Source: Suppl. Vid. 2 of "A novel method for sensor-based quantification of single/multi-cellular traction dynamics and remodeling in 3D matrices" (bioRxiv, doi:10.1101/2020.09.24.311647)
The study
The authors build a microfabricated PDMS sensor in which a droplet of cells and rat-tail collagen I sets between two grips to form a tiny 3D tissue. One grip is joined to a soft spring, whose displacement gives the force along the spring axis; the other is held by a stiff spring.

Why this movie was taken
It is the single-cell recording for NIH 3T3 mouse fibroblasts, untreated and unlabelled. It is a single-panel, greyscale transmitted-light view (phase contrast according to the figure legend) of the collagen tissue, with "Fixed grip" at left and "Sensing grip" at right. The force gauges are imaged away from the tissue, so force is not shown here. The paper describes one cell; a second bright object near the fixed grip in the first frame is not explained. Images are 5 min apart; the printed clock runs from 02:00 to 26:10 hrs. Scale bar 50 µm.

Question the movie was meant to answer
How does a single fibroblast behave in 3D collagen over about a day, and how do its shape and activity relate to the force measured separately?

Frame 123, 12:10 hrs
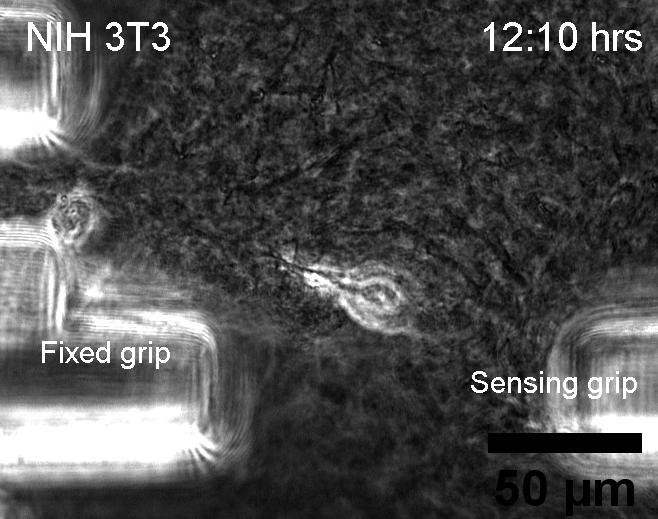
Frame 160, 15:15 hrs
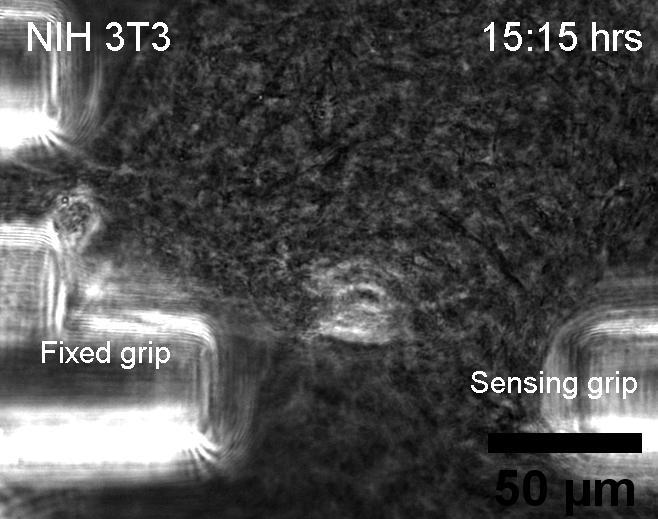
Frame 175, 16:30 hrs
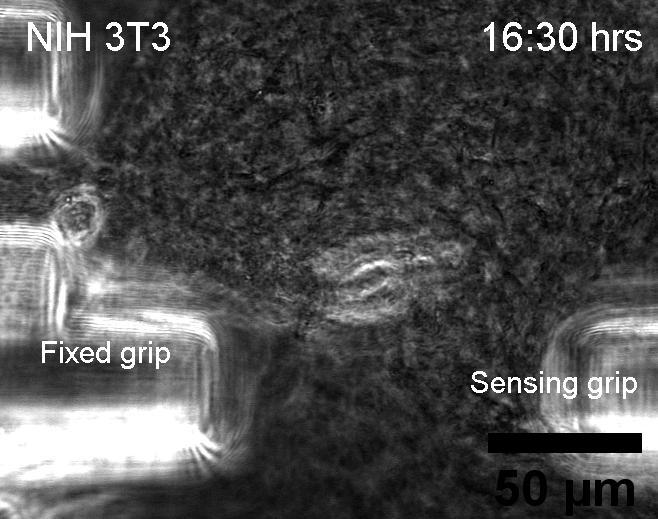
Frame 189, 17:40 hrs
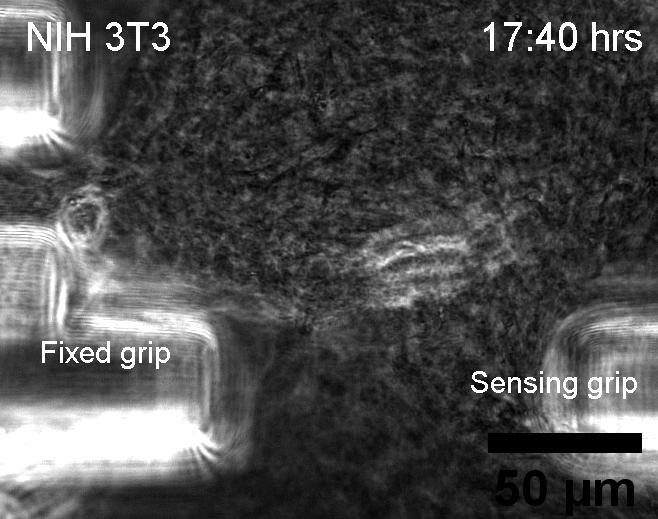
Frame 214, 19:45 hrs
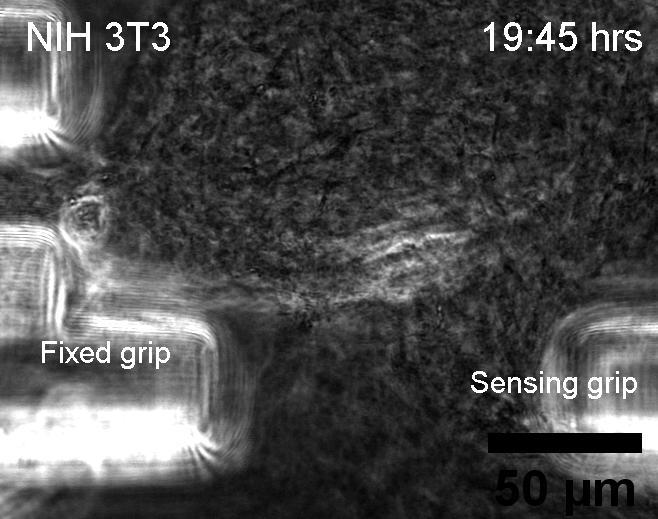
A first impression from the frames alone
Collagen converges on the fibroblast while the sensor hardly responds. Seen: the body moves into the gel and repolarises. My notes record collagen shifts of about 1.3 and 0.8 µm toward it from opposite sides, yet the sensing grip moves less than 0.5 µm. Inferred: much of the traction may be transverse or balanced within the gel, so a single-axis spring can read little while the cell remodels strongly. The cell's position at a free edge makes a transverse component likely. This would mean that low sensor force does not equal low cell activity.

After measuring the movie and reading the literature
Fibroblast "pull" peaks when sensor grip moves away
Collagen does close in around the fibroblast, but the sensor is not silent: the published force for this one cell is at its maximum then, and after 9 hours it rises when the grips move apart, opposite to what pulling should do; a second 3T3 recording shows this only late, and two cancer-associated fibroblast recordings show the expected direction.

First the limits. The raw gauge images that would settle the sign question are not available, and force was digitised by hand. One cell and one event were examined for convergence; grip direction was compared in four movies.

The reader proposed that between 15:15 and 16:30 collagen converged on the fibroblast while the sensor hardly moved, so traction might be hidden from a one-axis spring. The convergence is real: gel on the left moved 0.34 µm right, gel on the right 0.84 µm left, against a null of at most 0.09 µm in those boxes. It came after 15:50 and continued beyond 18 h. Gel above and below mostly moved upward together, with 0.13 µm net transverse closure at 16:30. Against my axial reading, transverse closure (0.49 µm) exceeded axial (0.08 µm) at 15:50, and transverse closure follows the plotted force (r 0.83) whereas axial does not (0.16). One transverse patch lies outside the sharp tissue edge, so I cannot call this traction, but a transverse component is not excluded.

The sensor was not quiet. The grip moved out and back over 0.70 µm, and the paper plots 16, then 20 (its maximum), then 15 nN. The axis-only readout is already modelled in Fig 3D.

Unexpectedly, this cell's plotted force rises when the grips separate: r = -0.81 with approach over 9-17.5 h, slope -5.3 nN/µm against a stated 4.6 spring. Fifteen-minute changes match at zero lag (-0.68; -0.62 at +10 min) and not elsewhere. The labelled 'Fast rise' is a ~0.9 µm grip step outward. By Fig 1, contraction should bring the grips together.

Counts: opposite direction in 2 of 2 3T3 movies, but the multi-cell one only after 15 h (-0.84; whole run -0.21). Expected direction in 2 of 2 CAF movies: single CAF +0.99, multi-CAF by rough endpoints only.

Also against: the 2-7 h force rise is about three times larger than tracked widening (poor focus), and a 2 h lag, hinted at by figure labels, gives +0.58 in levels though 0.07 in short-term changes. Grip tilt is not excluded.

Seen: the opposite direction. Inferred: a sign or orientation error in gauge processing (about 65%). If so, this cell's 'fast rise' is a fast release; nothing wider is claimed for fibroblasts. Interestingly, true axial force would then be low at 15:50, which would leave the reader's idea open for that moment, but the evidence offered for it does not support it.

The nearest opened paper, PMC2764386, already pairs fibre displacement with force in fibroblast gels. Only the sign disagreement is left as new, and the journal version was not found or read.

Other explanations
A. Transverse or internally balanced traction hidden from a one-axis sensor (first reader), about 20%. For: transverse closure 0.49 µm vs axial 0.08 at 15:50; transverse closure correlates with plotted force (r 0.83 over 9-17.4 h, 0.69 in the window); if the plotted sign is wrong, true axial force was low at 15:50. Against: one of its two patches ('below') lies outside the sharp tissue edge; the movement is mostly shared; by 16:30 axial closure (1.57) exceeds transverse (0.13); the plotted sensor was not quiet. No direct traction measurement exists to decide.
B. Focus, drift or out-of-plane motion as the whole closure, about 10%: drift removed by the fixed grip, null small, sharpness steady in frames 151-195. It may contribute to the shared upward movement.
C. Time offset, about 8%: Fig 4A stills appear labelled ~2 h before the movie clock ('9 hrs' resembles 10:55). At 2 h lag level r = +0.58 but 15-min changes 0.07, vs -0.68 at zero lag. Vid 4 and Fig 5A both span 2-26 h.
D. Swapped grip labels or a mirrored movie: cannot change whether the gap widens; excluded for the movie.
E. Visible grip tilts or moves differently from the gauge, about 15%, not excluded; a near 1:1 negative slope would be coincidental.

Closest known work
Nearest opened: PMC2764386 (passages), fibroblasts in collagen imaged on a force monitor; links protrusion/retraction and fibre displacement (example 1.27 µm in 1 h) to matrix contraction. Same: fibre movement of this size beside a force readout, so the convergence is a known kind. Differs: many cells, bulk gel. 
PMC4951163 (passages): uniaxial single-cell sensor that measures linear unidirectional force. Same: one-axis readout. Differs: no 3D gel. 
PMC6472805 and PMC5635002 (abstracts only): cell forces remodel collagen irreversibly. 
Left as new: only the disagreement in direction between the visible grips and the plotted 3T3 force. A journal version or correction was not found in the searches (26, 28, 29, 39) and was not read, so it may already be corrected there.

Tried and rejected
Single-reference grip tracking jumped by a fringe before ~5:35; replaced by multi-gap tracking, main test restricted to 9-17.5 h. A 2 h lag was tested and fails on short-term changes. Faster widening than narrowing as a general rule: not found (6 steps >0.6 µm each way). Vid 5 correlations (-0.70/-0.76 with widening) are withdrawn: the automatic reading of its plotted markers was faulty (79 nN read at a frame plotted near 118). Only endpoints are kept: from frame 41 to 119 plotted force rises ~50 to ~118 nN while the gap narrows by ~5-6 px; at frame 161 (~169 nN) it is narrower again. The drug phase is refocused and cannot test the sign.

